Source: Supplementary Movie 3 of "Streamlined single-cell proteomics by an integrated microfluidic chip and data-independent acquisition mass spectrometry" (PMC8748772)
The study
The authors build a two-layer, valve-controlled PDMS chip (iProChip) that prepares 1 to 100 human cells for mass spectrometry. Each unit has a cell capture, imaging and lysis chamber, a digestion vessel and a peptide desalting column.

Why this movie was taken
It documents sample preparation steps in one capture chamber; the frames are labelled "Cell capturing" and "Cell lysis". The view is bright field, without fluorescent markers. The paired small outlines are wedge-shaped twin pillars, spaced 5 µm apart, that act as size-based cell traps; ten pairs are visible, matching the 10-trap chamber. In the protocol, cell suspension enters at 3 psi, and the lysis buffer holds RapiGest surfactant, TCEP and chloroacetamide, with incubation at 75 °C for 30 min on a shaker; whether the incubation is filmed is not stated. The cells are probably PC-9 human lung adenocarcinoma cells, but the movie description does not name them. Scale bar 150 µm. Frame interval and playback speed are not given.

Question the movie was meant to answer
What happens to cells in the trap chamber during the labelled steps?

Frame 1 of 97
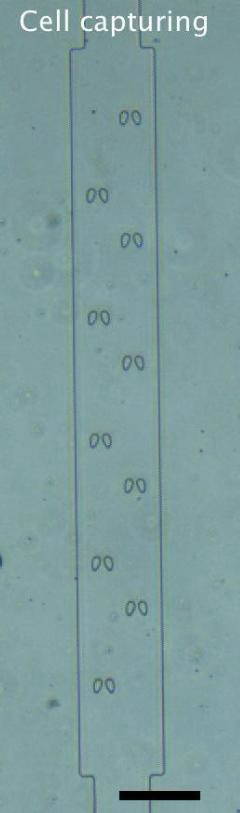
The system is a suspension of human cells about to be sorted by size and taken apart for proteomics. They are almost certainly PC-9 lung adenocarcinoma cells, because the study's companion capture movie, described as PC-9, shows this same chamber and recording. Detached from their substrate, such carcinoma cells normally round up under cortical actomyosin tension to some 10–20 µm across. Each is a membrane-bound package holding roughly a hundred picograms or more of protein. At gentle pressure, a cell that size should lodge at the 5 µm gap between twin pillars, because its cortex and stiffer nucleus resist squeezing through, while fluid and small debris pass. In other traps of this kind, a seated cell cuts off the streamline through its gap, so the next cell tends to bypass it (PMC6187229). That should steer later cells to the staggered traps beyond.

The lysis step then tests the cell's integrity: RapiGest should dissolve its membranes and unfold its proteins, while TCEP reduces disulfide bonds and chloroacetamide caps the freed cysteines, readying the proteome for digestion.

At this moment the capture step is labelled as under way, but no cell has arrived. All ten traps have clear gaps, and no rounded, refractile, cell-sized body lies in the chamber; the few faint specks are too small or indistinct to call cells. This is therefore the empty baseline, and a single still cannot show whether flow has begun.

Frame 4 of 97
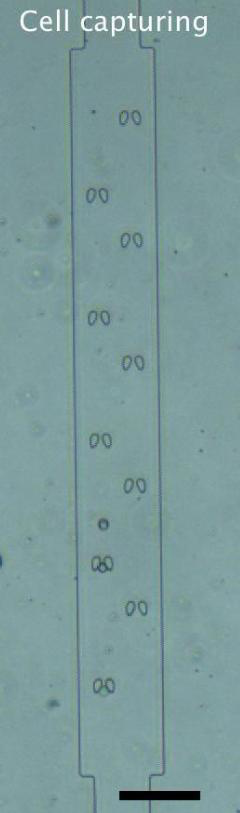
The first cells have entered the chamber, and the twin pillars are beginning to hold them by size. One rounded, dark-rimmed cell sits in the mouth of the third trap from one end of the chamber, and a paler, low-contrast body now fills the mouth of the end trap. The pale body is probably a second cell lying at another height. Both lie where the pillars splay apart, which suggests that flow enters from that end and presses each cell into the narrowing gap.

A third cell is free in the open chamber, in line with the occupied third trap. It is probably being carried past it, though one still cannot show whether it went around the pillars or squeezed between them. Its smooth, round, dark-rimmed outline, roughly 15–20 µm across, fits an intact, detached carcinoma cell, well above the 5 µm gap.

All three appear between one frame and the next, so they arrived quickly relative to the frame interval, or the recording skipped their approach. The other eight traps remain empty.

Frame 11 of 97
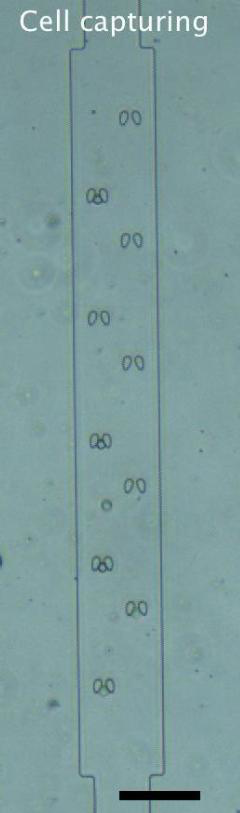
The flow is now seating cells one at a time, and five traps hold something cell-sized. Two new, sharply outlined cells lodged in quick succession in the fifth and ninth traps from the inlet end, joining the one in the third. A pale, low-contrast body has also settled in the second trap, like the one still held in the end trap. Other pale bodies of the same size drift freely through the chamber, so these two are probably cells seated at another height. All sit in the wide mouth facing the same end, confirming the direction of flow.

Seating is not instantaneous: the newest clear cells slide almost 2 µm deeper into their gaps within two frames. Cortex and nucleus probably yield slightly under pressure before resisting the 5 µm gap.

Capture is selective but inefficient. One cell appeared against the outer flank of an already occupied trap and was gone soon after, which fits a plugged gap diverting flow around it. Other cells passed empty traps, and one reached the far end of the chamber, so landing probably depends on a cell's streamline as well as its size. Another cell is still in transit.

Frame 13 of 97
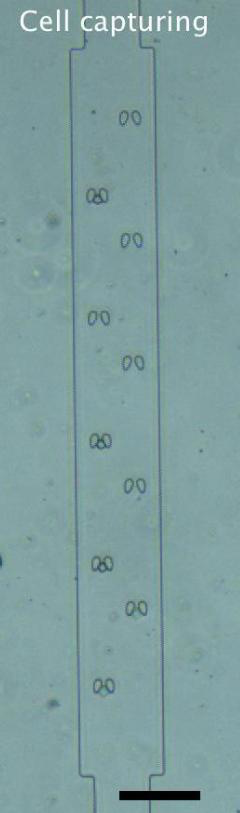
Capture has paused at five occupied traps: flow still delivers cells, but none that entered over this interval was retained. One free cell touched or skirted the outer flank of the seventh trap from the inlet, probably the one previously in transit, while another had just passed the end trap. Both have now left the view.

The seventh trap was empty, so a plugged gap is not needed to send a cell around the pillars. A 5 µm gap probably draws only a small share of the flow in a chamber about 150 µm wide. A cell follows the streamlines around its centre, so unless these lead into the trap mouth, it slides past.

The three sharply outlined cells keep their rounded shape and sink by well under a micrometre, so their early slide into the gap is levelling off. They are probably held by fluid pressure against the narrowing gap, with cortex and nucleus resisting passage; adhesion need not contribute. The two pale occupants, in the first and second traps, also stay put. Nothing suggests membrane rupture or escape.

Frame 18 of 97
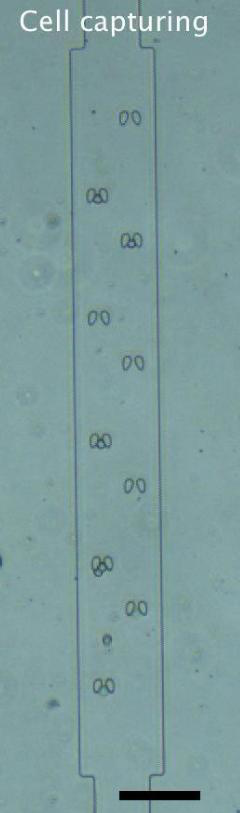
The chamber has gained another cell, seated in the eighth trap from the inlet, so six traps are now occupied. It joins the pale occupant of the second trap in the column opposite the other four, so capture works on both sides of the chamber. It appeared seated from one frame to the next and has stayed put, so it was probably wedged by flow within a single frame interval.

Most arriving cells still escape: several passed through, some beyond the ninth trap, while four traps remain empty. Two of these travellers looked broad and pale, probably because they were out of focus at another height rather than swollen.

A second cell now touches the inlet-facing side of the cell in the third trap. The seated cell probably blocks much of the gap flow, leaving little force to hold the newcomer; an earlier contact of this kind was brief, so a lasting doublet is unproven. The seated cells keep their rounded outlines, with no sign of rupture.

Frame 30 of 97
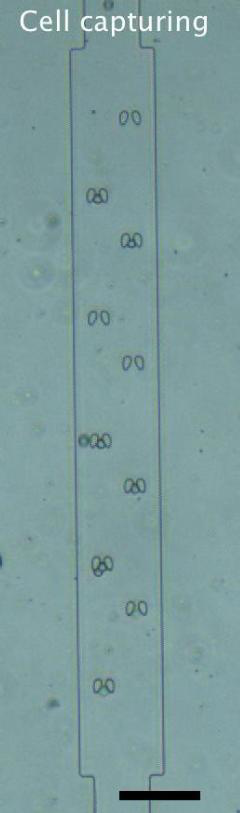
The fourth trap from the inlet has captured a cell, bringing the occupied traps to seven and those in its column to three. A cell entered the inlet just before this one appeared seated, and another slid along the end trap's flank, so either may be the same cell, though its path is unseen. Earlier, another cell skirted this trap while it was empty and was not kept, so the same gap can miss one cell and hold another. This supports the idea that a cell's streamline, not size alone, decides capture.

The pair at the third trap has stayed together throughout, while several free cells swept past. The lasting doublet, left unproven earlier, is now well supported. Residual flow around the first cell may pin the second, or cadherin adhesion may join them; the contact alone cannot distinguish these. Either way, one trap can add two cells' protein to the sample.

Another cell lies against the outer flank of the occupied fifth trap, probably in transit. The seated cells remain rounded and unruptured.

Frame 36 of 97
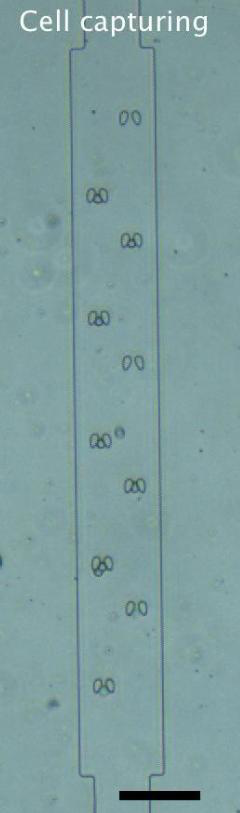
The seventh trap from the inlet has caught a cell, the eighth trap to fill, and every trap in its column is now occupied. One frame earlier a free cell had just passed the occupied fifth trap and was heading roughly toward this gap, so it is probably the cell now seated, though the entry itself is unseen. An already filled trap may thus send a cell around itself and leave it free for a trap further along. The seventh gap previously missed a passing cell, which again points to the approach path as well as size. Retention here rests on one frame.

Cells still arrive unevenly. Several crossed the chamber without being kept, then few or none were visible before the next arrivals, as expected from a dilute suspension. Another cell is now skirting the fifth trap.

The earlier captures and the second cell at the third trap stay in their traps under continued flow. The cell in the fourth trap has slid about 1 µm deeper since it was caught, repeating the early yielding seen in the fifth and ninth. No outline shows rupture, so the proteins are probably still enclosed for lysis.

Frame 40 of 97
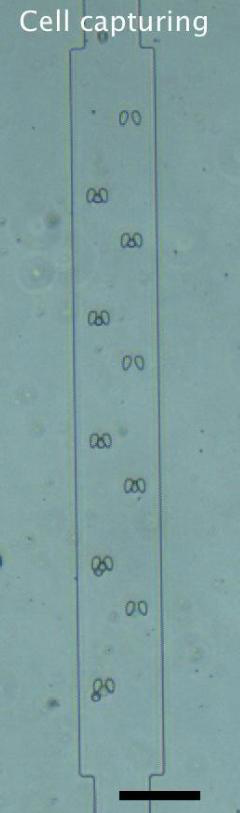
Flow is now bringing cells in a small burst, yet the eight occupied traps gain no ninth. The cell in the seventh trap has stayed held, sliding a little under 1 µm deeper, so its retention is now well supported. The newest contact is at the end trap, where a rounded cell touches the inlet-facing tip of one pillar rather than sitting in the gap. A cell lay just upstream of this tip one frame earlier; if it is the same one, it has slowed sharply, probably stalled where flow divides around the pillar. It may still slide around the pillar or be swept off.

Two other cells appeared at this trap's opposite flank and were gone a frame later. The pale body that has filled its mouth since the first arrivals, probably an out-of-focus cell, may be diverting them, but a poor approach path would do the same. Another cell came up to the occupied fifth trap and did not stay, so the lasting doublet at the third trap is not an automatic result of meeting a seated cell.

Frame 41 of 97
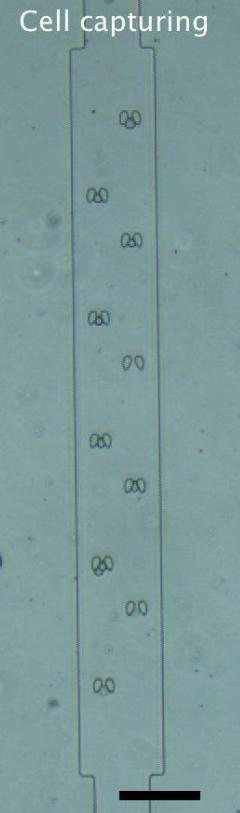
The tenth trap, farthest from the inlet, has caught a cell, the ninth trap to fill and the fourth in its column; only the sixth is still empty. The cell sits in the inlet-facing mouth and bulges beyond the pillar tips, less deeply seated than most of the others. It may be larger, stiffer or still wedging in. Its arrival shows that a cell can pass nine traps and still be held, so serial traps partly offset the poor odds at each gap. Retention rests on one frame.

The cell touching the pillar tip at the end trap has gone, so that contact was a brief stall, not a capture. Without a narrowing gap on both sides, flow probably peeled it off. It might be the cell now in the tenth trap, but its path is unseen.

The pale body in the end trap's mouth remains after this departure, as it has since the first arrivals, so it is probably a cell held at another height. No free cell is evident, so the burst has probably passed. The earlier captures and the doublet hold without visible rupture, and the cells in the fourth and fifth traps settle about 1 µm deeper, as if still yielding to pressure.

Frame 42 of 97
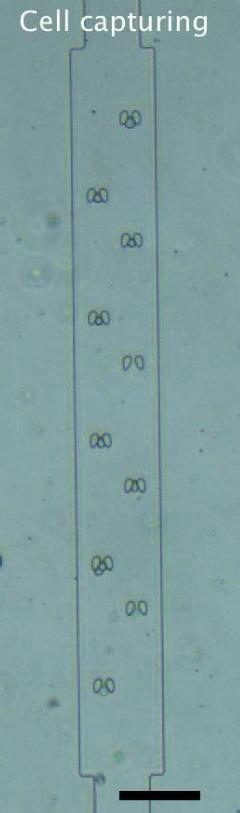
The newest capture is holding: the cell in the tenth trap stays in place at nearly the same depth, so its retention now rests on two frames. It looks wider than the cells in the eighth and ninth traps, roughly 20 µm against nearer 15 µm. Size therefore helps explain why it bulges out, since a wider cell meets both pillars earlier in the narrowing mouth. Stiffness or unfinished wedging could still contribute.

Flow is bringing in new cells. A dark-rimmed, cell-sized body has appeared at the chamber's inlet corner, where it may be entering or briefly slowed against the wall. A paler body just inside is probably another cell out of focus, and it resembles the pale occupants of the first and second traps.

Those two pale occupants keep their places, which supports reading them as cells seated at another height. The other captures and the doublet at the third trap show no rupture, leaving only the sixth trap open.

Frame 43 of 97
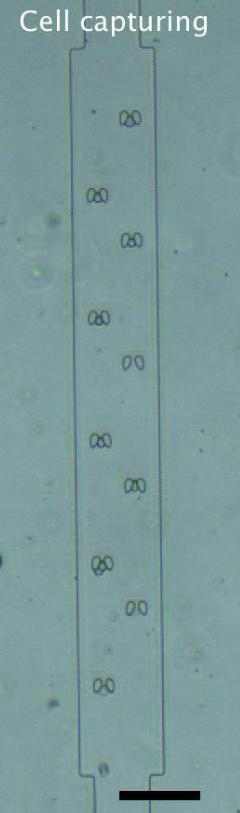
Flow is carrying the cell at the inlet corner into the chamber, but slowly. It has moved off the wall by only about one cell diameter, roughly 15–20 µm, whereas many earlier cells crossed much of the chamber between frames. The cell probably sits in the sluggish fluid where the channel widens, where wall drag and the expanding stream leave little force on it. A brief contact with the wall could also have held it back. Its outline now looks slightly elongated, which could reflect tumbling or a second cell attached, and one frame cannot settle this.

The paler neighbour is no longer at its earlier position, so flow probably carried it on along a faster path, though no capture of it is evident.

The wide cell in the tenth trap has slid about 2 µm deeper, so it was still wedging in. Under sustained pressure the seated cells yield slowly: the one in the fifth trap now sits about 5 µm deeper than when first seen, and those in the fourth and ninth about 4 µm deeper. Such creep is probably the cortex and cytoplasm deforming into the gap before the nucleus. None has passed through or ruptured.

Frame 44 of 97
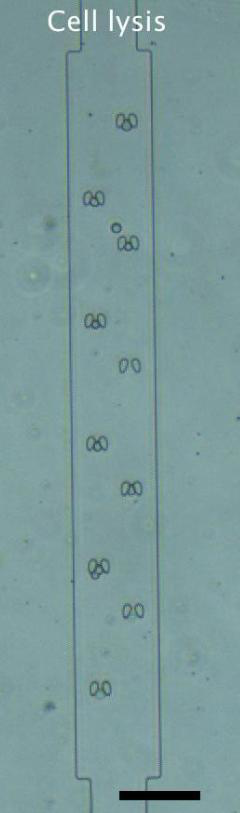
The protocol has moved to lysis, but the cells are still whole, so this is the pre-lysis state: the RapiGest buffer probably either has not reached them or has not yet dissolved their membranes. All seven sharply outlined captures, and the second cell at the third trap, keep crisp edges. The pale occupants of the first and second traps are still there too, and only the sixth trap is open. Surviving the changeover shows that wedging outlasts the capture step.

The seven clear cells have sprung back 1–2 µm toward the inlet-facing mouth relative to their pillars, and the one in the fifth trap looks rounder. They had been creeping into the gaps under flow, so a shared reversal suggests that driving pressure fell during the changeover. Cortical tension and elastic recoil would then round the cells up and ease them out. The pressure itself is not recorded.

A round, intact cell about 18 µm across lies free between the eighth and ninth traps. It may be the cell from the inlet corner, now gone, but a break in the recording hides its path. Unless it is flushed out, its protein could join the sample despite never being trapped.

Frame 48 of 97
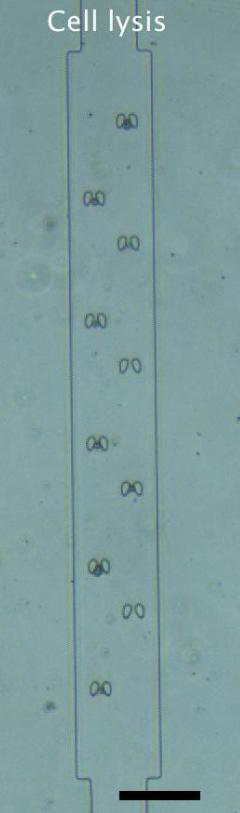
The captured cells are now lysing: their smooth, bright-centred outlines first turn dark and granular over two frames, then collapse in the next into smaller, irregular remnants. Surfactant has probably breached the plasma membranes, letting soluble cytosol escape, while the dark remnants may be nuclei, chromatin or cytoskeleton that dissolve more slowly. Outright dissolution is incomplete, so solubilisation seems to lag behind loss of integrity.

The cells change at nearly the same time throughout the chamber, suggesting that lysis buffer spread quickly relative to the frame interval, but they finish unevenly. The pale bodies in the first and second traps darken with the rest, which confirms that they were almost certainly cells. The first leaves a shrunken residue, whereas the second vanishes completely. The eighth keeps only a faint trace; its cell and the second trap's either dissolved or were squeezed through. The tenth keeps a compact clump, and the doublet at the third merges into one dark mass. The sixth trap, always empty, does not change.

The free cell disappeared as darkening began, before trapped cells collapsed, so renewed flow probably swept it away rather than lysis erasing it.

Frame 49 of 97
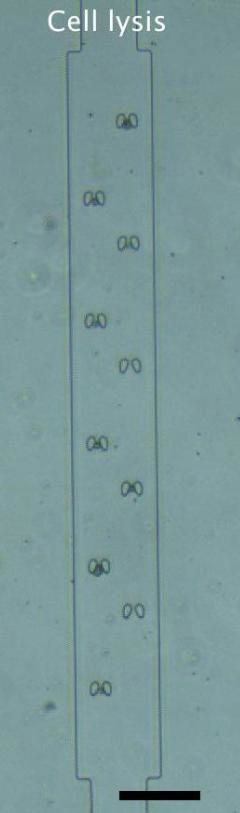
Lysis has slowed sharply: after the rapid collapse, the cell remnants barely change over this interval. Dark, irregular residues keep their shape and place in the same traps, including the compact clump in the tenth and the merged doublet in the third, while the eighth still holds only a faint trace.

This fits a two-speed breakdown. Surfactant probably opened the thin plasma membrane and released soluble cytosol quickly, leaving a denser residue of chromatin, nuclear material and cross-linked cytoskeleton that yields slowly. Such residue may need the protocol's 75 °C incubation, though nothing here shows whether heating has begun. Loss of cell shape is therefore not the same as complete protein extraction, and released protein is invisible in bright field.

The ninth trap's remnant still fills the narrowing mouth as a small wedge, so residual pressure or sticky, decondensed chromatin could be holding it there; the frames cannot separate these.

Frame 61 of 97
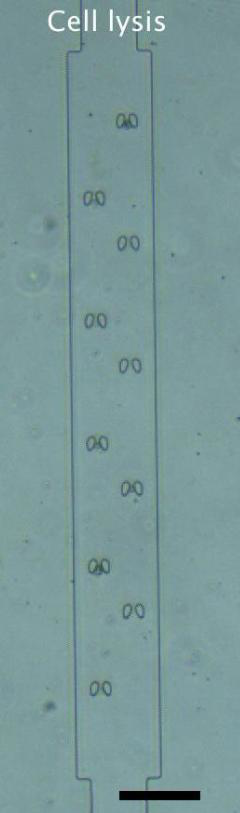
The cell remnants are dissolving gradually. The end and seventh traps go from small dark residues to nearly open gaps, the eighth loses almost its last trace, and the ninth's wedge loses more than half its contrast. The third trap's doublet and the tenth's wide cell lose only about a quarter and still leave the largest clumps, with smaller residues in the fourth and fifth. Larger or more compact remnants should outlast small ones if surfactant works inward from their surfaces, probably dispersing chromatin and cytoskeleton.

A small speck between the tenth and ninth traps drifts back toward the inlet by about 60 µm, slowing as it goes. If it reports the fluid, forward flow has stopped, so the remnants probably dissolve in place rather than being pushed through the gaps. Those still seated are then more likely held by sticky material than by forward pressure.

This weakens the earlier suggestion that dense residue must await heating; it yields steadily, though heating could be contributing unseen. Cleared traps mean loss of visible structure, not proof of complete protein extraction.

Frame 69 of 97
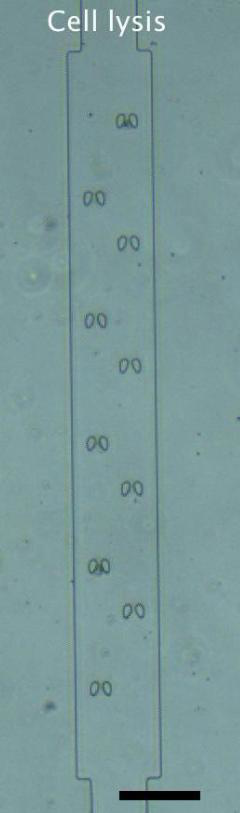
The last cell remnants are dissolving slowly, and only the largest resist. The fifth trap's residue fades until its gap looks almost open, and the fourth keeps only a trace. The doublet's mass at the third trap and the wide cell's clump in the tenth persist, each losing only about a fifth of its contrast. This supports the idea that the amount and packing of material set how long a remnant lasts. Two cells' merged chromatin and cytoskeleton, or one large cell's, probably offer surfactant less surface per unit mass. Decondensed chromatin may also form a viscous gel that slows its entry; DNA is not a target of RapiGest, TCEP or chloroacetamide, so it can disperse without being cut.

The speck near the ninth trap rests for a frame, then jumps about 35 µm toward the inlet in a single frame. It slides past the eighth trap's flank and slows again, about 110 µm in all. The fluid therefore surged briefly backward, in the direction that would push material out of the trap mouths, yet both big clumps stayed seated. They are probably anchored between the pillars by sticky or wedged material. Dissolution in place still fits best, although small dispersed fragments would be invisible here.

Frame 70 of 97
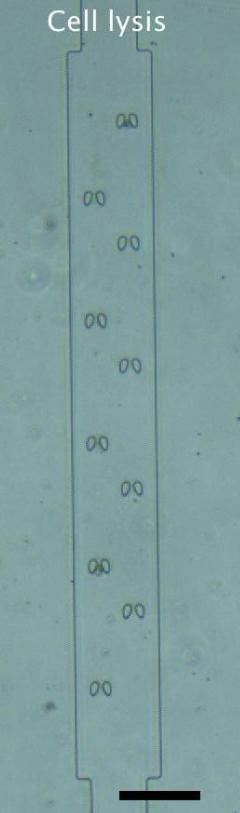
The cell remnants do not dissolve measurably over this interval. The doublet's mass in the third trap and the wide cell's clump in the tenth keep their extent and place, the fourth trap still holds its trace, and the cleared traps stay open. This suggests that the surviving material, probably packed chromatin and cytoskeleton, now disperses too slowly to register between neighbouring frames, rather than that lysis has ended.

The speck now beside the eighth trap has crept about 5 µm toward the inlet, while fainter marks nearby stay fixed to the pillars' frame. It is the one that slid down from the ninth trap, so the backward surge has died away to a slow creep. Fluid is therefore probably almost still, so no forward push acts on the clumps. Surfactant would then reach them mainly by diffusion, and released protein should stay mostly in the chamber, though bright field cannot show it.

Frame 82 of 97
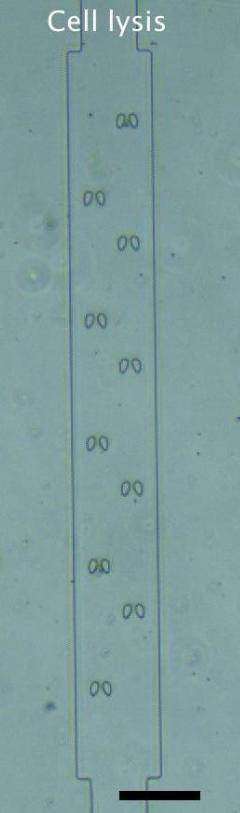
The last two cell remnants are still dissolving, slowly but measurably. Since the previous note, the wide cell's clump in the tenth trap and the doublet's mass in the third have both become smaller and paler. Each now survives mainly as residue between the pillars, with less bulging from the mouth. Material is thus lost first from the exposed side, as expected if surfactant works inward from the surface and the narrow gap shelters the core. This supports slow dispersal of packed chromatin and cytoskeleton rather than an end to lysis.

The speck beside the eighth trap drifts about 15 µm further toward the inlet, covering about half of that in the first third of the interval. The fluid is therefore probably settling toward rest, which favours dissolution in place and diffusion-limited loss of debris.

The fourth trap's gap is now clear. The tiny dark spot just outside its mouth is not cell residue, because it was there before any cell arrived.

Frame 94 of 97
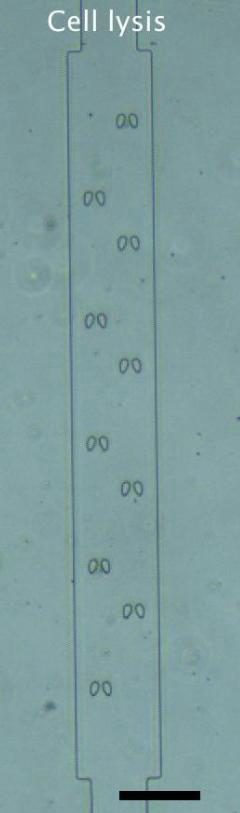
The last two cell remnants have nearly dissolved, both without leaving their traps. The wide cell's residue in the tenth trap and the doublet's in the third fade steadily and at much the same pace, each losing over a third of its remaining contrast. The tenth is down to a faint trace between the pillars, and the third remains slightly more distinct. Because each pales where it sits, with no piece seen to break away or slip through the gap, surfactant is probably still loosening packed chromatin and cytoskeleton into fragments too small to give contrast.

The doublet is darker mainly because it began with more material; in proportion, two merged cells clear about as fast as one wide cell. Both are clearly slower than the smaller remnants, so bulk or packing probably matters more than cell number, though two examples cannot prove it. The sheltered cores between the pillars are now yielding too, so the narrow gap delays surfactant access rather than blocking it.

Near-complete visible dissolution still cannot show whether proteins are fully unfolded, reduced or alkylated.

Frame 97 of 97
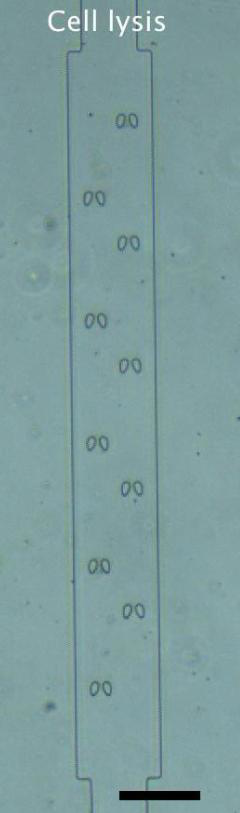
The residues in the third and tenth traps are still dispersing, each paling slightly where it sits, so surfactant is probably loosening the last packed chromatin and cytoskeleton of the doublet and of the wide cell. The change is small and shows only against the frames just before. No piece breaks away or moves toward the outlet.

The chamber thus ends with almost no visible cell structure: cells held by size kept their outlines until lysis, lost them quickly, then left dense cores that cleared far more slowly, the largest lasting longest. That order fits rapid membrane failure followed by gradual solubilisation, although nothing here separates the surfactant's effect from any heating. Released protein is invisible in bright field, so how completely it was extracted, reduced and alkylated must be judged from the mass spectrometry.

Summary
The chamber holds detached human cells, almost certainly PC-9, by size, then lets detergent dismantle them. Flow pushes rounded cells, about 15–20 µm wide, into the mouths of the twin pillars. Cortex and nucleus probably resist passage through the 5 µm gap, but the cells yield slowly, sinking several micrometres deeper in some traps. The chamber begins empty (frame 1). By frame 41 nine of ten traps are occupied: seven by sharply outlined cells, two (the first and second from the inlet) by pale ones probably at another height. With a second cell at the third trap, that makes ten cells; only the sixth trap stays empty. Many others pass by, so a cell's streamline probably matters as well as its size.

Cells are still whole when the label changes to lysis (frame 44). They darken at frames 46–47 and have collapsed by frame 48, probably because surfactant breached their membranes. Dense remnants, perhaps chromatin and cytoskeleton, then clear slowly. By frame 61 several traps look nearly open, while the doublet and the wide cell in the tenth trap leave the largest clumps. These shrink in place to faint traces by frame 97. Real times are unknown.

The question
The movie answers this partly. Visible events are clear: cells seat in the pillar mouths (frames 4–41), keep their outlines into the lysis step (frame 44), lose them together (frames 46–48), and leave remnants that fade nearly completely (frames 49–97). The big clumps thin without visibly passing through the gaps and stay seated through a backward surge of fluid (frames 62–66), so dissolution in place fits best. The cells in the second and eighth traps vanished too quickly to exclude being squeezed through.

Capture paths are often hidden between frames. The pale occupants of the first and second traps are identified as cells mainly because they darken with the others. Bright field cannot show protein release, reduction or alkylation. Without a clock or temperature record, lysis rate and the role of heating remain unknown.

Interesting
Lysis has two speeds. Cell outlines collapse quickly, but dense cores persist, longest in the doublet and the wide cell, which fade at about the same proportional rate. Chromatin-rich material may dissolve last, perhaps delaying recovery of nuclear proteins. The two phases are clear; the composition is a guess. Membrane and DNA dyes, nuclease treatment and timed proteomics would test it.

Two cells stay together at the third trap from frame 18 until lysis, although other contacts were brief. Residual flow may pin the second cell, or cadherins may join them. The association is well supported, its cause unknown. Cadherin staining, calcium chelation and stopping the flow could separate these. One trap can thus contribute two cells' protein.

Seated cells creep into their gaps during capture, up to about 5 µm, then at the changeover (frame 44) all seven sharply outlined ones spring back 1–2 µm. Viscoelastic yielding under pressure, then recoil as it falls, would explain both. The movements are measured; the pressure drop is inferred across a recording break. Pressure steps with and without blebbistatin, a myosin II inhibitor, would test whether cortical tension drives the recoil.

